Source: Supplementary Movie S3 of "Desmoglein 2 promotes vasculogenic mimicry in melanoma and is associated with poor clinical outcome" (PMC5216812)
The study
The authors examine DSG2, a cadherin-family surface protein, in melanoma cell lines and patient tumours. Using siRNA knockdown and a blocking peptide, they test whether it affects melanoma cell behaviour in culture, including survival, proliferation, migration, adhesion and how cells arrange themselves on Matrigel, a basement-membrane gel.

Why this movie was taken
It is the control for a DSG2 knockdown movie of the same line. C32 human melanoma cells, which express high levels of DSG2, were transfected with control siRNA, then (72 h later for C32, according to the methods) seeded on growth-factor-reduced Matrigel. Imaging began within 15 min of seeding. Single panel, greyscale, apparently transmitted light; no fluorescent marker is described. One frame about every 5 min for about 6 h (74 frames); the printed clock runs from 00:00:00 to 06:04:35. The focal plane was shifted during filming to follow cells into the gel, so some focus changes are not biological. No scale bar is given.

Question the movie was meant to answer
How do control C32 cells move, change shape, contact one another and become arranged on Matrigel over time?

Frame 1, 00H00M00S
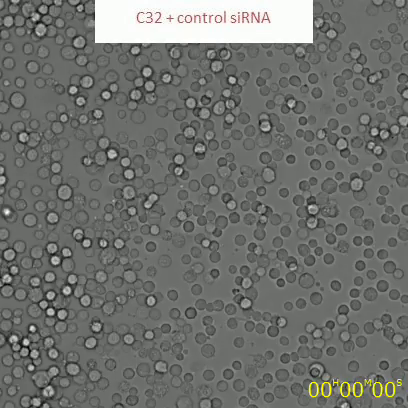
C32 melanoma cells have just been detached, dispersed and settled onto Matrigel, a gel rich in laminin, collagen IV and other basement-membrane proteins. On such gels, cells normally engage the matrix through integrins, extend actin-driven protrusions, and pull on the gel and on each other with actomyosin. Some aggressive melanoma lines thereby assemble into cords and networks resembling vessels, known as vasculogenic mimicry. Holding such structures together requires cell–cell adhesion, and DSG2, a calcium-dependent cadherin usually found in desmosomes but also present outside them, is the candidate here. These control-siRNA cells should keep their high DSG2, so they set the baseline for the knockdown.

At this point the cells are still in their suspension shape: nearly all are smooth spheres with no visible protrusions, which suggests cortical tension still dominates and spreading has not begun. They are dense but spread fairly evenly, as singles, touching pairs and small clumps. Those contacts probably reflect chance settling or incomplete dissociation, and a still frame cannot show whether they are adhesive. Differences in brightness mostly report cell height relative to focus, not cell state. A few granular, ragged-edged cells may be damaged or dying. No cords or networks exist yet, so any later order must arise from this scattered population.

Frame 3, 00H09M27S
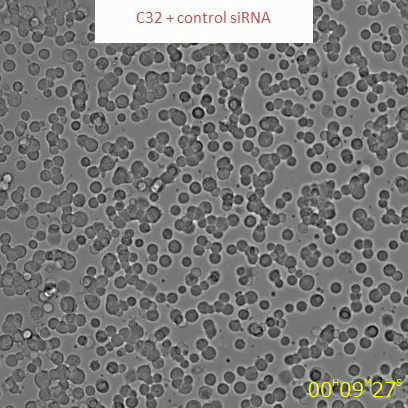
The C32 cells are finishing their fall onto the Matrigel and gathering into small groups. Most of the cells that differed in brightness now share one dark, sharp appearance, which supports the earlier reading that brightness reported height, although refocusing may contribute. What were mainly singles and pairs at the start are now many clumps and short, crooked chains, with clearer gel between them.

The cells remain round without obvious protrusions, so crawling is unlikely to have brought them together in under ten minutes. More probably they sank, drifted or rolled into neighbours and stayed there. Within several clumps, neighbours meet along broad or straight boundaries, as expected when adhesion begins to flatten cortices against each other, but cells overlapping in depth could look similar. Surface cadherins can bind within minutes in other cells, so DSG2 could contribute here, though nothing in this movie identifies the adhesion molecule. The chains are loose aggregates, not yet a network.

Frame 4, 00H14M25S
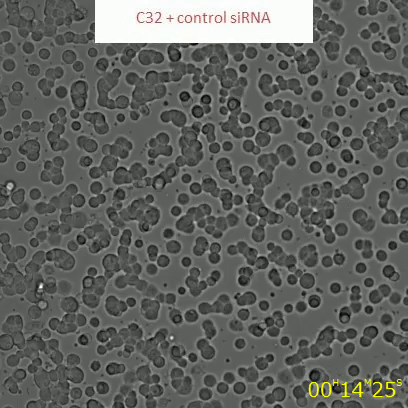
The C32 cells are turning chance contacts into adhesive ones. Over five minutes many touching spheres have drawn together into smooth-sided units: pairs have become bean- or dumbbell-shaped, notches between chain members have filled in, and some boundaries are now hard to see. Isolated cells nearby stay round and mostly in place, so refocusing alone is unlikely to explain the change. This strengthens the adhesive reading of the broad boundaries over simple overlap in depth, although some stacking remains.

In other cells, such contacts widen as cadherins engage and cortical tension falls at the interface, while actomyosin on the free surface rounds the group's outline. That is probably happening here. DSG2 may contribute, but other cadherins could suffice. The faint boundaries need not mean cell fusion.

Most cells still lack visible protrusions, though a few have slightly spiky edges, perhaps early filopodia or blebs. The movement is therefore mainly local compaction, with clumps tightening but no continuous network yet.

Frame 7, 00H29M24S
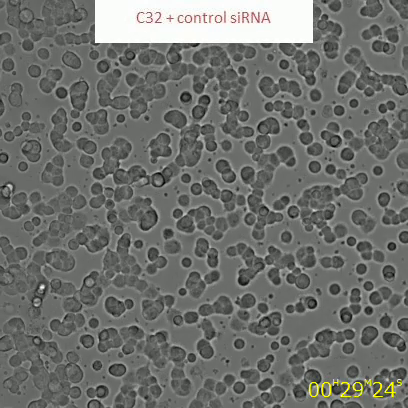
The C32 cells are strengthening contacts they already have rather than recruiting many new partners. Over fifteen minutes, lobed pairs smooth into pear-shaped or oval units, and cells within chains become blocky, meeting along straight, narrow interfaces. Several boundaries in one chain are now clearer, which supports closely pressed but separate cells rather than fusion, though focus also affects their visibility.

Probably, cadherin-type adhesion widens each interface while cortical actomyosin rounds the free surface. DSG2 could help stabilise these contacts, but the movie cannot separate it from other adhesion molecules. A few cells also elongate: one formerly round cell tapers toward its chain neighbour, suggesting tension across the contact or early polarisation.

Most isolated cells stay round and nearly in place, so matrix spreading and crawling still lag behind cell–cell adhesion. Compaction is gradual and local, with a few adjoining groups drawing together. The overall pattern of clumps and gaps is largely kept, without a connected network.

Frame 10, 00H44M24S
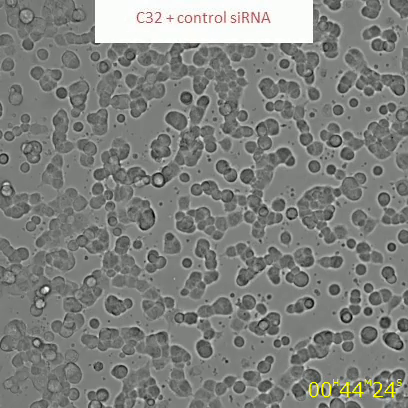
The C32 cells are beginning to engage the matrix while their cell–cell contacts keep maturing. Until now, single cells beside the clumps stayed round; over these fifteen minutes a few lose that shape step by step, becoming pointed, triangular or squarish and paler, as if flattening. Because corners appear even on cells with no obvious neighbour, cell–cell pulling alone cannot explain them. Integrin adhesion to laminin or collagen, with actin-driven protrusion, is the likely cause. Many other singles remain spherical, so the switch is not synchronous.

Groups are also coming under tension. One cell of a pair stretches into a taper that reaches the large clump beside it, joining the two, and some groups now have straight or slightly concave edges, as expected when actomyosin pulls between anchored points. Another large cluster gains a smoother, more continuous margin as its outer cells close ranks. Links remain local, and most gaps between groups persist.

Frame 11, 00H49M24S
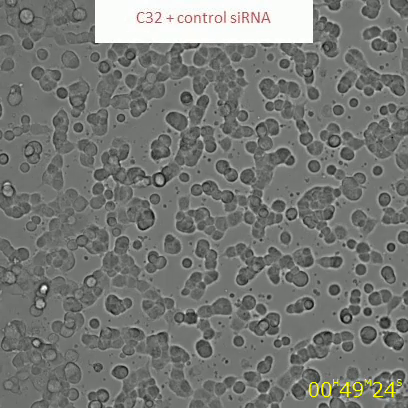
The C32 cells are in a slow phase, consolidating existing groups without much rearrangement. Chains, large clusters and the gaps between them are nearly unchanged over these five minutes, so the contacts are stable on this timescale, although stability alone does not show which adhesion molecule holds them.

The clearest remodelling is in the central cluster, where the upper cells close up into a smoother mass and their boundaries become less distinct. This is probably continued contact widening and cortical tightening, though overlap or focus could also hide boundaries. The tapered cell joining this cluster keeps its link, and the pointed single nearby stays angular, supporting sustained matrix attachment over a passing shape fluctuation. Many other singles are still round.

One round cell now sits on previously empty gel near another cluster. Its smooth shape and sudden arrival suggest drifting or late settling more than crawling, so cell supply to the surface may not be quite finished.

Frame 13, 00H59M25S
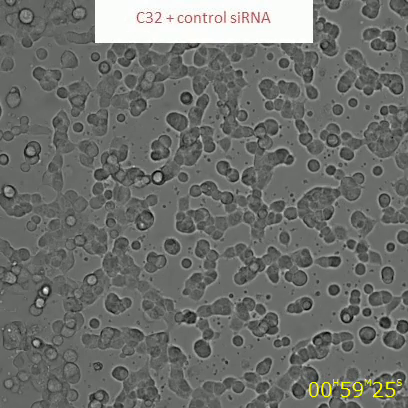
The C32 cells have resumed recruiting neighbours, and small groups are being drawn closer through single cells. One sphere between the central chain and a large cluster stays round for about five minutes, then turns blocky and paler as its side flattens against the cluster. A narrow gap still separates it from the chain, so it half-fills the space between the two groups without yet bridging them. Another round single shifts a short way to touch the cluster beside it and stays there. Short reach, followed by cadherin-type adhesion and actomyosin pulling, probably explains both; drift could have made the second contact.

Compaction also continues: a lobed group loses its notches and a dumbbell-shaped unit becomes oval. A few more singles become angular, supporting gradual, unsynchronised matrix engagement. Shape change also runs the other way, as one isolated, tapered body rounds into a granular sphere over ten minutes. Cortical tension may be outcompeting weak matrix adhesion there, though early damage or preparation for division could look similar.

Most gaps persist, so the links remain local.

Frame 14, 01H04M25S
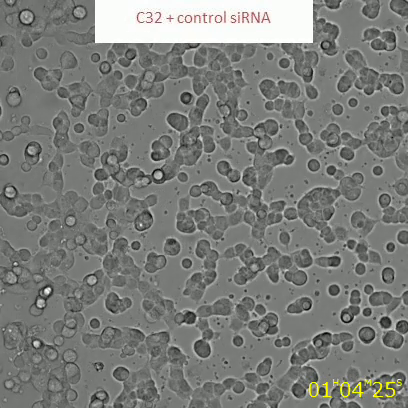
The C32 cells are again consolidating what they have built, with almost no change in who touches whom. Over these five minutes the chains, the large clusters and the gaps between them keep their layout, and the pale, flattened cells joining neighbouring groups in the centre hold their positions. Links made earlier therefore persist, probably because cell–cell adhesion and matrix anchorage together balance actomyosin pulling. This persistence does not single out DSG2.

Remodelling is mostly small and local: one short, lobed group on open gel becomes smoother and more pear-shaped, consistent with continued contact widening. The pointed single near the central chain stays angular, while nearby singles remain round, so matrix engagement is still unsynchronised.

One small, isolated granular cell has become more ragged and speckled. Blebbing or early death is a likelier reading than preparation for division, which would usually leave a smooth, round outline, but one cell says little about overall survival.

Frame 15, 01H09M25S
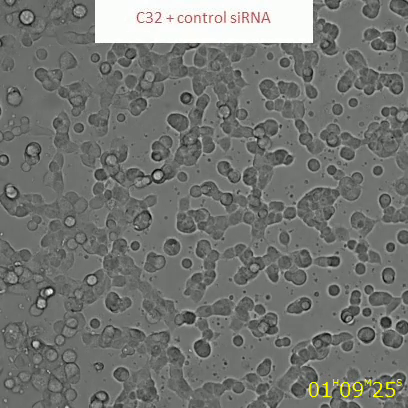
The C32 cells keep their layout, but some are now probing the gaps between groups with thin processes. In the centre, a pale, flattened cell hanging from a chain had a faint tapered tip; it now sends fine extensions from its free end toward the group below. A spindle-shaped single beside it keeps slender spikes at both ends, with the lower one pointing at that same group. Because these spikes last across both frames, they are more likely actin-based protrusions or retraction fibres held by matrix adhesion than transient blebs. Whether the tips have made adhesive contact is unclear.

The large cluster nearby keeps its neck to the adjoining group while its lower margin loses some lobes, consistent with continued cortical tightening. Many singles remain round, so protrusion is still limited to some cells. The isolated ragged cell has become smaller and more compact, which fits shrinkage during death, although withdrawn blebs could look similar.

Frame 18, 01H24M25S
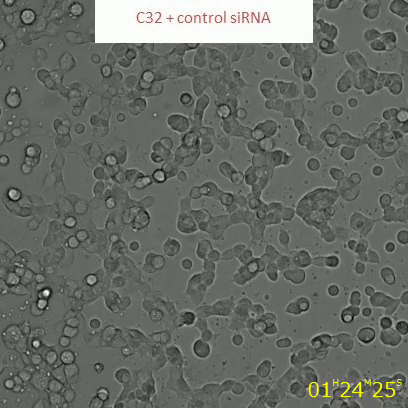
The C32 cells are turning beaded chains into smoother, tensioned strands, and more of the narrow gaps between groups are closing. In the centre, neighbouring cells in the horizontal chain flatten and merge their outlines into a strand with concave sides, and its end cell now appears to meet the tip of the large cluster. Near that cluster, a tapered cell keeps its process, which now seems to reach the adjoining group. Cell–cell adhesion and actomyosin pulling between matrix anchors probably drive both. The flattened cell noted earlier still shows no clear link to the group below.

Small units also keep compacting: several dumbbell pairs become smooth ovals, while many isolated singles stay round, so fusion of outlines still depends on contact. On the denser side, a granular cell resting on the flattened sheet gradually becomes a sharp, compact sphere. Rounding is possible, but nearby cells sharpen too, so refocusing probably contributes. Wide gaps remain open.

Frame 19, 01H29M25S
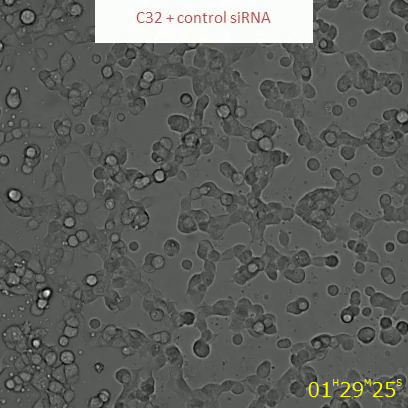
The C32 cells mostly hold their arrangement over these five minutes: the central strand, the large clusters and the wide gaps keep their positions, so the recently joined links are at least stable over this interval. What changes is the tension and spreading of individual cells. In the column of cells above the horizontal strand, the narrow lower neck becomes smoother and more concave, as expected if actomyosin pulls between adherent neighbours and matrix anchors. The pale single beside the upper central cluster looks more sharply triangular, which suggests continued integrin-based attachment and spreading, though focus may sharpen its corners.

Near the upper right groups, a fine process now appears to extend from a compact cluster toward its neighbour across a narrow gap. It is probably an actin-based protrusion, but contact is uncertain. Many isolated cells remain round, so spreading is still unsynchronised. The continued cohesion fits cadherin-type adhesion, without showing DSG2's share.

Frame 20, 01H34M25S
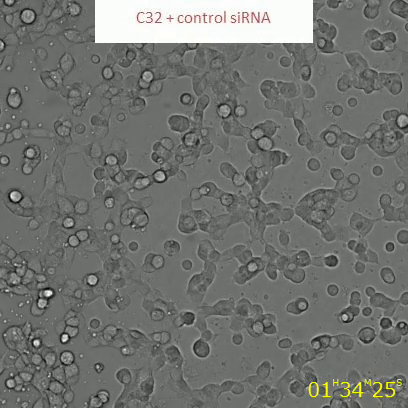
The C32 cells are holding their contacts under tension, with little rearrangement over these five minutes. The central column, the strand below it and the large cluster beside them keep the same neighbours, and their concave edges and narrow necks persist. Cell–cell adhesion and matrix anchorage therefore seem to be balancing actomyosin pull, though this does not identify DSG2 as the adhesion molecule. The tapered and triangular cells around the column also stay extended, supporting lasting matrix attachment over brief protrusion.

Several spheres resting on or beside flatter cells look brighter and more sharply outlined, including one in the central clump. Because many change together while the flatter cells beneath become fainter, a focal shift is more likely than coordinated rounding. The difference in height is probably real: some cells have flattened against the gel while others still sit above them, perhaps with less access to matrix ligands. Isolated spheres remain unspread, and wide gaps stay open.

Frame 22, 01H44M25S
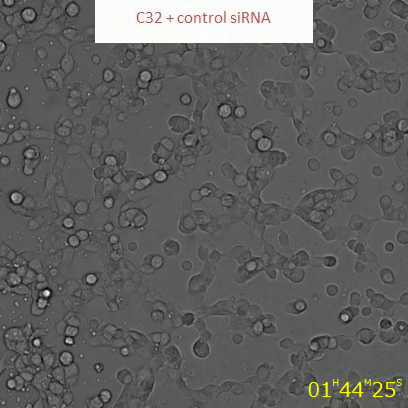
The C32 cells are converting a tentative contact into a load-bearing one. At the last note's interval the end cell of the central strand was still rounded where it met the tip of the large cluster. Over these ten minutes it draws out into a taper, and the two sides now form a smooth hourglass-shaped neck. This strengthens the earlier reading that they had joined: touching alone need not reshape the cell, whereas adhesion coupled to actomyosin pull probably would. A cadherin could carry that force, but DSG2's share remains untested here.

A similar link appears on the denser side, where a pointed cell extends a narrow process that seems to reach the group above it, while the horizontal group below the centre becomes a straighter, more stretched strand. Protrusion is not all outward: the spiky outer tip of the cell in the central column becomes blunter, suggesting slight retraction. Most isolated spheres stay round, and wide gaps persist, so connection still grows mainly between neighbouring groups.

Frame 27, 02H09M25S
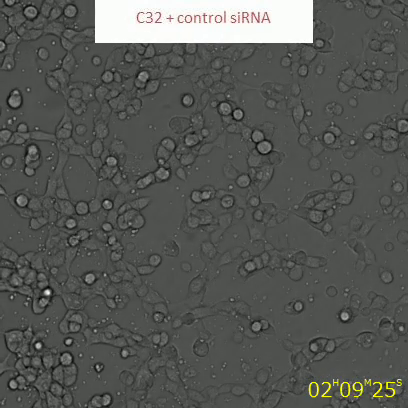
The C32 cells on the denser side now form a mesh-like sheet: flattened, angular cells join neighbouring clumps and enclose gaps with straight or concave edges. A downward focal shift probably reveals some of this, so not every link is new. The concave edges nevertheless suggest cells anchored to matrix and to one another, with actomyosin pulling between those anchors.

Below the centre, a cell that ended in a dark, rounded tip at the edge of its group becomes a blunt, elongated member in line with it, mostly in the first ten minutes. Adhesion and contraction probably drew it in. The hourglass neck between the central strand and large cluster remains traceable, though fainter, which supports a lasting link without identifying DSG2 as its basis.

One smooth sphere lying on the dense sheet becomes granular, then lumpy and ragged over about fifteen minutes. Blebbing during death is likely, while its neighbours stay intact. Many other spheres remain unspread.

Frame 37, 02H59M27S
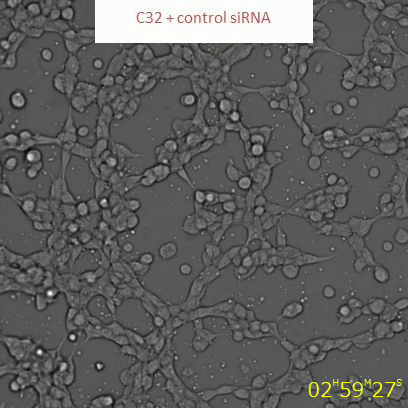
The C32 cells have now linked their groups into a branching network of cords around open, cell-free gaps. Focus on the gel surface improves during the interval, so some cords probably existed earlier, but several links are new. The diagonal chain's blunt end draws into a taper that joins the dense sheet, while a small teardrop-shaped cell beneath it stretches across a gap to the cluster below. Below centre, strands from three directions meet at a node.

Narrowing necks, such as the strand descending into the dense sheet, suggest actomyosin tension carried through cell–cell contacts and matrix anchors. A blunt cell at the end of the lower central cluster also extends a long point into open gel, probably by integrin-anchored protrusion. This resembles the early cords described in vasculogenic mimicry, but no lumen or DSG2-specific role is shown.

The ragged cell on the sheet breaks into fragments, supporting death. Isolated spheres persist, so incorporation remains incomplete.

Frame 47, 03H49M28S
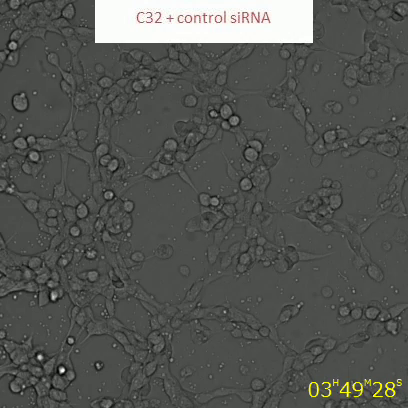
The C32 cells are now maintaining and tightening the network more than extending it. Through about forty-five minutes the main cords, nodes and large open gaps keep their layout, so cell–cell adhesion and matrix anchorage apparently withstand the sustained pull. In the dense sheet, a small enclosed gap narrows gradually as cells along its edge crowd inward; spreading or contraction could do this. The grape-like cluster to the right of centre loses part of its pointed outer end and becomes more compact, probably through actomyosin tightening.

Beside the sheet, a fine thread between an isolated granular sphere and a nearby cell becomes visible about fifteen minutes before the end of this interval. The neighbour shifts slightly back toward the sheet over the same period, widening the space between them, so the thread may be a retraction fibre drawn from an earlier contact; a new protrusion is also possible.

The cords' sudden thinning in the last five minutes is mostly a focal change, not network breakdown, because flat cells fade together across the field while round cells sharpen. That plane reveals many spheres still on or beside the flattened cells. DSG2's contribution remains untested here.

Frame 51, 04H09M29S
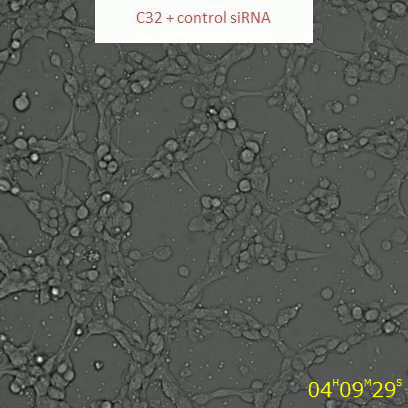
The C32 cells are keeping their network intact under load, and at least one divides within it. In the dense column, a rounded cell carries a band across its middle, as expected of chromosomes aligned at metaphase, and within five minutes (by 04:04) is replaced by two half-sized bright cells side by side. Mitosis is the likeliest reading, and the column around it stays joined.

As the focus moves back toward the gel, cords that had faded reappear with the same nodes and open gaps, confirming that the earlier thinning was optical. The pointed cell leaving the lower central cluster keeps its reach over about twenty minutes, so its matrix attachment is lasting.

Other remodelling is local. A small opening at the lower edge of the dense sheet narrows and rounds as cells close around it, by spreading or by actomyosin contraction. Beside the sheet, the isolated granular cell goes from nearly round to teardrop-shaped toward the thread joining it to its neighbour, though their separation hardly changes. That suggests the thread now carries tension, but has not yet reeled the cell in.

On the sheet, a granular cell loosens into separate vesicles, probably apoptotic fragmentation, while its neighbours stay joined. Lasting cohesion fits cadherin-type adhesion, without isolating DSG2.

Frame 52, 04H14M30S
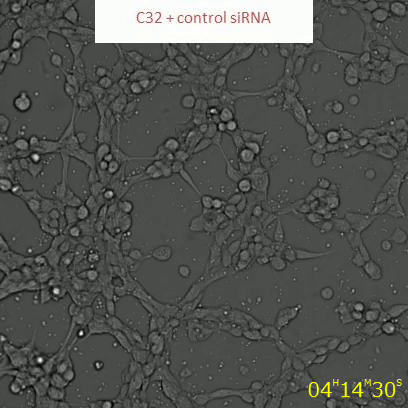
The C32 cells are holding their network steady: over these five minutes the cords, nodes and open gaps keep their layout, so cell–cell contacts and matrix anchors still balance the pull. In the upper part of the dense sheet, thin straight threads persist, including one from a flattened cell to the neighbouring cluster, which suggests they are anchored and under tension. Beside the narrow strand there, a second fine process from the group above down to the tapered cell is also still in place and easier to see as focus sharpens. It was already faintly present at least fifteen minutes ago, so it is a maintained protrusion or retraction fibre more than a new one.

The isolated granular cell becomes smoother and more compact, keeping its taper toward the thread without clearly moving closer. Cortical tightening under a sustained pull could explain this.

In the small group at the lower right, a round cell that had just elongated is replaced by two smaller, touching spheres in line with its long axis, while the round cell beside it stays put. Division is the likeliest reading, since overlapping cells sliding apart would not usually give two such compact halves in one step. Some cells are therefore proliferating while they hold the network.

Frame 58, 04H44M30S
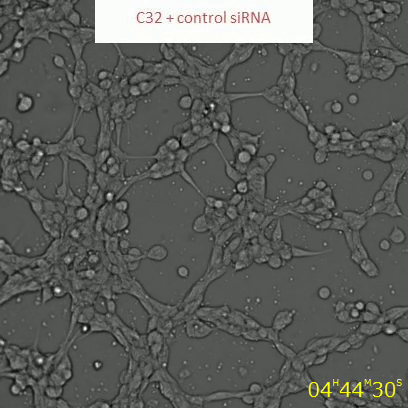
The C32 cells are tightening the network along its existing links, and outlying cells are being gathered into cords and nodes. The bridge between the upper central cords and the node to their right becomes thinner and straighter, while the round cell beside that node disappears into its outline. Along the bottom, another stretched cord also thins. Actomyosin tension carried through cell–cell contacts and matrix anchors probably drives this, though the slowly changing focus also alters the edges.

The grape-like cluster gradually draws into a narrower wedge continuous with the cords on either side, so part of the network is still maturing from clump to cord. The tapered process beside the narrow strand persists and thickens, favouring a lasting link over a passing filopodium.

In the cord at the upper right, a rounded cell keeps a band across its middle for about twenty-five minutes and then, in the last five, becomes two bright bodies. This is probably a mitosis completed inside a cord that stays connected.

The teardrop-shaped cell beside the dense sheet now sits slightly closer to its neighbour, so the thread may be starting to reel it in. An isolated cell at the far right lengthens a pointed tip it already had, while other singles stay round. The main open gaps persist, consistent with durable adhesion but not proof of DSG2's role.

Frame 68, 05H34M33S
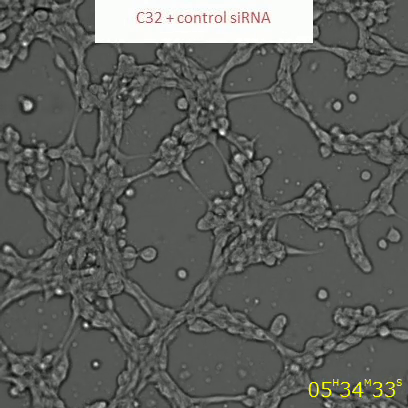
The C32 cells are compacting their cords and nodes while keeping the same overall network, and contraction now outpaces new spreading. Over fifty minutes the grape-like cluster becomes a blunter wedge, the beaded group at the lower right packs into a lumpy mass, and the hanging branch smooths. Cadherin-type adhesion with actomyosin tightening probably drives this. Division continues inside the network: early in the interval a round cell on the inner edge of the upper cords becomes two half-sized bright spheres within five minutes (by 04:54), and both stay attached.

The diagonal link from the central cluster and the fine process beside the dense column grow fainter. Focus drifts steadily through this interval and even the surviving bridge to the upper right node dims along its far half, so this alone does not show that they are failing. A cell at the top of the dense column does round up into a blunt knob, reshaping the adjoining gap. The far-right single's point shortens to a blunt apex but does not disappear.

The teardrop cell rounds up and comes almost against its neighbour, strengthening the idea that its thread reeled it in. Conversely, one bright sphere shifts off the dense column within about ten minutes, suggesting a loosely held cell displaced by movement beneath. DSG2's share remains untested here.

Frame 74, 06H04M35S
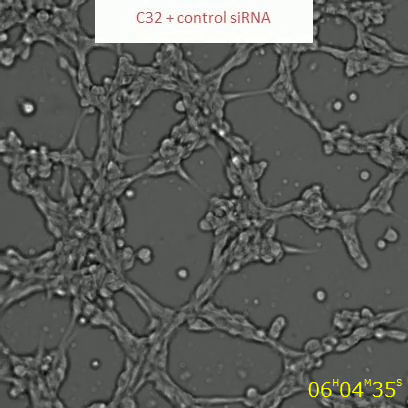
The C32 cells end the movie in a contractile, maintaining phase: the main cords, nodes and open gaps survive, while individual cells draw in. The hanging branch shortens slightly, and a pointed cell on the central strand withdraws its tip into a thicker, smoother link. Adhesion coupled to actomyosin tightening probably drives this.

Cells are still dividing in place. In the lower-right cord, one bead-like member rounds up and, within about five minutes (by 05:59), shows two bright halves separated by a dark cleft, while the cord around it stays continuous. Mitosis is the likeliest reading.

Two thin processes from the central groups toward the cluster below become fainter, but a faint line can still be followed across most of each gap. Focus is drifting, and a bridge that clearly survives also dims, so retraction cannot be separated from defocus. A neck beside the dense column likewise looks thinner, yet holds. There is thus no clear sign that fine attachments fail before multicellular cords.

The reeled-in cell stays beside its neighbour without visibly merging and becomes lumpy, perhaps by blebbing. Isolated spheres still persist. Over six hours, scattered control cells have built a durable branching network, but DSG2's contribution can only be judged against the knockdown.

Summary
C32 cells build this network by balancing three things: cell–cell adhesion, attachment to Matrigel, and probably actomyosin pulling through both. At 00:00 they are scattered, mostly smooth spheres. By about 00:09 they have gathered into clumps and short chains, probably by settling and drifting. From 00:14 to 00:30 touching cells compact, widening their contacts and smoothing their shared outlines.

Spreading comes later and unevenly: from about 00:44 some cells become angular, probably through integrin anchorage. Between 01:09 and 01:45 thin processes and tapered cells bridge narrow gaps, and beaded chains become smooth, concave strands. By 02:59 cords and nodes surround open gaps, although refocusing reveals some links that probably formed earlier.

Thereafter cells mainly maintain and tighten this layout. From 04:44 to 06:04 clumps pack into cords and outlying cells are drawn in, while the main cords survive. Between about 04:04 and 05:59 at least five rounded cells in the groups and cords split into two, probably by mitosis. A few cells fragment, probably dying, and some single spheres never join.

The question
The movie answers the question clearly for overall arrangement: control C32 cells go from dispersed spheres (00:00) to compact clumps and chains (00:49), tensioned strands (01:29) and a branching cord network (02:59–03:49) that persists and tightens until 06:04. Contact and shape change are also well shown, with cells adhering first, then spreading and tapering between groups.

Movement is answered only partly. Early drift, crawling and pulling are hard to separate at five-minute intervals, and focal shifts obscure when some links formed or whether fine ones retract. No lumen is visible.

Nothing here labels DSG2. In the companion DSG2-siRNA movie, cells also compact into clumps by about 00:30 and make short cords, but the field ends as separate islands: the largest holds about a fifth of the cell-covered area, against nearly all of it in the control. This fits a role for DSG2 in linking groups more than in first contact, but it is one field per condition and seeding density was not matched here.

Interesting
1. Isolated cells often stay round for six hours while grouped cells spread; several remain near their original positions from 00:49 to 06:04. Contact may promote spreading or survival, or these cells may be damaged. I am confident of the pattern, not the cause. Sparse seeding with a viability dye and active-integrin staining would test this.

2. A granular sphere tethered by a thread, visible from about 03:34, becomes teardrop-shaped by 04:09 and lies almost against its neighbour by 05:34. Contractile threads may recruit outlying cells. I am fairly confident it was drawn in, though it could have crawled along the thread. Laser-cutting the thread, or inhibiting myosin II with blebbistatin, while imaging labelled actin would distinguish these.

3. Cells divide inside the network without visibly breaking it: rounded cells split by 04:04, 04:14, 04:44, 04:54 and 05:59. Mitotic cells may keep their cell–cell junctions while releasing the matrix, or may simply sit on top of load-bearing neighbours. I am confident that they split, less so of how they stay attached. Labelled chromatin and tagged DSG2, with traction beads in the gel, could tell these apart.

